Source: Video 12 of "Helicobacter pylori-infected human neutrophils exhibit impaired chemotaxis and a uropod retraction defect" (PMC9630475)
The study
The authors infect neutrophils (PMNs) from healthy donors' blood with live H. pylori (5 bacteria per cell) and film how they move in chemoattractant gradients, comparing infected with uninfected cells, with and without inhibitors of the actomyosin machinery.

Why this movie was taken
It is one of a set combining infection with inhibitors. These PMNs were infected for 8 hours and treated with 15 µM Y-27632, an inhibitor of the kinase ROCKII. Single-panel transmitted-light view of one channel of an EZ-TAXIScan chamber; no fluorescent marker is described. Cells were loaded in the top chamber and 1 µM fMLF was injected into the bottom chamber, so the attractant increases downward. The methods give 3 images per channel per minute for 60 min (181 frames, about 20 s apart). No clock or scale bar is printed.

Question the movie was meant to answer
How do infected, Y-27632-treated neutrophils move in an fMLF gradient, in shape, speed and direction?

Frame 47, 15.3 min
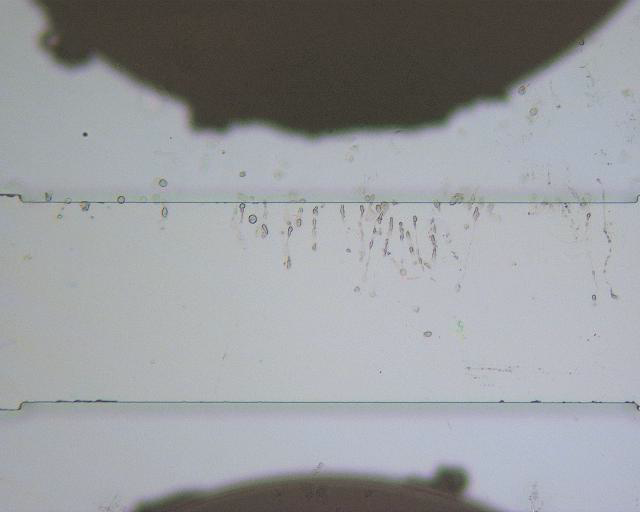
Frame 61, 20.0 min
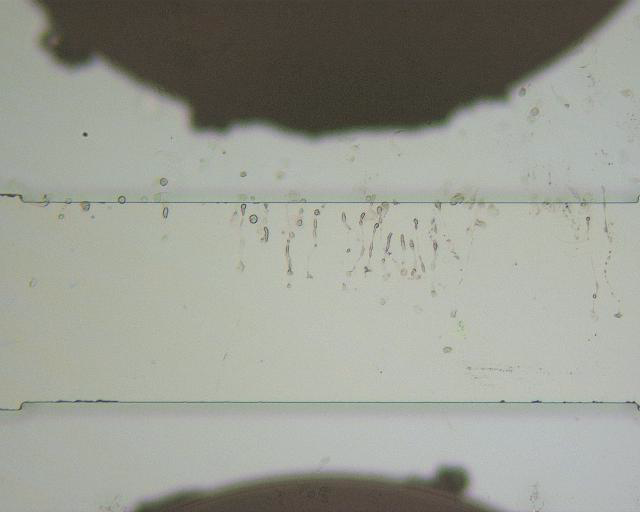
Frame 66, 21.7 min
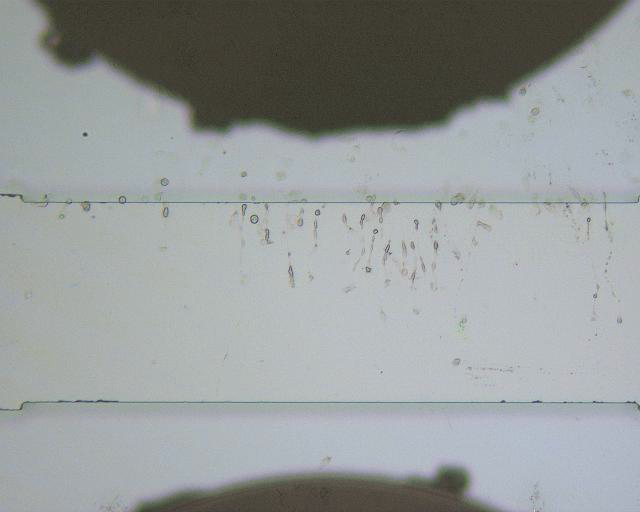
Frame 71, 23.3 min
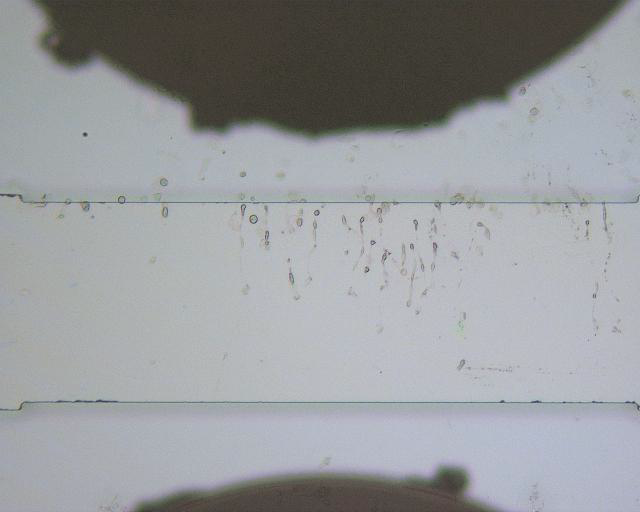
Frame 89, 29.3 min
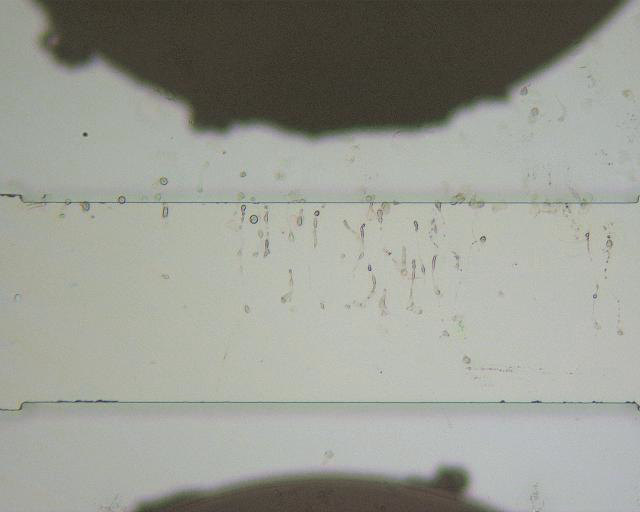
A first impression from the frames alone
Neutrophils under ROCK inhibition may shed motile, pale, possibly anucleate front fragments that chemotax on their own. Frames: the leader parts from a strand that keeps dense knots and a dense body behind it, then crosses the terrace alone. Later, a small pale body travels toward fMLF ahead of a curved cell, while that cell condenses into a dense round body that gains little. Several other small pale, tail-free bodies reach the far third while dense bodies stay on strands. Established: human neutrophils can yield motile, chemotactic, nucleus-free cytokineplasts after brief heating. Inference: strong front protrusion with failed rear contraction could pinch off similar fragments. If so, counting bodies as cells would overstate how well whole infected, inhibited neutrophils migrate. The leader is fairly large and refractile, so it may be a whole cell; the small pale body may already have been separate by about 23 min.

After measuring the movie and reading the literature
Some ROCK-inhibited neutrophils seem to split, pieces crawl
In films of human neutrophils treated with a ROCK inhibitor, eight hand-picked partings suggest that a small piece can break off a stretched cell and crawl on, but the films cannot show whether a piece has a nucleus or prove that the drug is the cause.

Two tests that the claim needs could not be made: no DNA dye was used, so a nucleus was tested in 0 of 8 pieces; and with one movie per condition and hand-picked events, the drug is not proven as the cause.

The first reader proposed that ROCK-inhibited, infected neutrophils shed pale front pieces that chemotax alone. Neither named example holds as described. The leader most likely is a cell that drops its tail: contrast stays at 8.6 to 8.3 across the break, though area falls from 113 to 85 and its contrast is below that of the curved cell, so a partial cell is not excluded. The small pale body ahead of the curved cell is real and motile but did not come from it; it is free by frame 65-66, from the site of a small dark body to the left.

Other cells do come apart. I found eight partings, five clear. Three are in Video 11, uninfected with Y-27632, where a front piece leaves a stretched cell at frames 13-14 and two more part at frames 20-23. Two are in Video 8, infected at 4 h. The two in Video 12 are weaker: in one the link is faint for some frames and the piece is over half the size of the rear; in the other a thread remains for a while. The one in Video 7 may be a tail or second front.

Counts point partly toward the inhibitor. Small to large moving objects in mid-terrace give 0.46-2.55 in four drug movies against 0.13 and 0.05 without. Stricter counts are less kind: 8 small per 73 large tracks in drugged Video 7 is like 6 per 65 in infected, undrugged Video 4, and each infected movie exceeds its uninfected partner. Galleries show that debris and tail knots enter these counts. Thus infection is not required but may contribute.

A likely mechanism, untested, extends what the paper describes: Y-27632 cells are dumbbells with ruffled poles and a thin waist. If the waist breaks, a pole can leave. Fig. 7g would allow a piece without a nucleus; Fig. 5A and 7h show lobes at both poles.

In the parts I read, the paper does not report pieces. The nearest paper I opened describes motile neutrophil bodies without nuclear signal in mouse lung. What is left as new is the filmed parting under ROCK inhibition. Nuclear and membrane dyes in uninfected cells, with and without Y-27632 and scored blind, would settle it.

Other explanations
1. Separate small cells or platelets that crossed the edge (0.2). For: several small tracks, such as those starting near (29,242) and (164,234), show no parent, and the named pale body has no proven parent. Against: 5 clear partings from a joined larger body; almost none in Video 3.
2. Whole cells that are thin or out of focus (0.15). For: Video 12 bodies flicker between pale and dark. Against: they stay small in sharp frames, with full-size dense cells in the same field.
3. Both pieces keep nuclear lobes (0.4). For: Fig. 5A, 7h, and the large piece in Video 12. Against: small size of other pieces. Not tested.
4. Ordinary tail loss: best reading of the leader, possible for the Video 7 case. It does not fit partings where the small piece leads.
5. Infection, with or without drug, raises fragmentation: not excluded; three of three paired counts are higher with infection. It is not needed, as 3 of the 5 clear partings are in uninfected Video 11.
6. Tracking errors and debris: explain a large part of the counts, not the 5 clear partings.

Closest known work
Opened: PMC13419584 (preprint, passages), the nearest: motile neutrophil bodies without nuclear signal in mouse lung capillaries, with greater speed and persistence than nucleated cells. Same: small motile neutrophil-derived bodies. Differs: mouse, in vivo, nuclear dye used, linked to PAD and mechanosensitive signalling; no ROCK inhibition or front shedding in the passages. Opened: PMC9630475 (source): same cells, drug and dumbbell shape; no fragmentation found. Left as new: the filmed parting of a small crawling piece from a Y-27632-treated human neutrophil in an fMLF gradient. Abstract only: PMC4552846 (anucleate leukocyte fragments bleb), PMC13105093 (cytoplasts after vital NETosis), PMC3808352 (uropod retraction defect through RhoA), PMC13738519 (Myo10 and physical coherence of dendritic cells). From memory, not tested: heat-made cytokineplasts, keratocyte lamellipodial fragments, DOCK8-deficient T-cell shattering.

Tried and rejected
Leader as a front fragment: not supported; contrast hardly changes when the tail breaks, though area falls and a partial cell is not excluded. Curved cell as parent of the pale body: rejected at full rate. Infection as a requirement: rejected by uninfected Video 11; infection as a contributor: not excluded. Strict track counts as proof of a drug effect: rejected for Video 7, 8/73 against 6/65 in undrugged Video 4. Small tracks in Videos 7, 11 and 4 include scratches, debris and tail knots. The first segmentation run returned nothing (likely timed out) and was replaced. Integrated contrast is not mass and was used only for relative size.

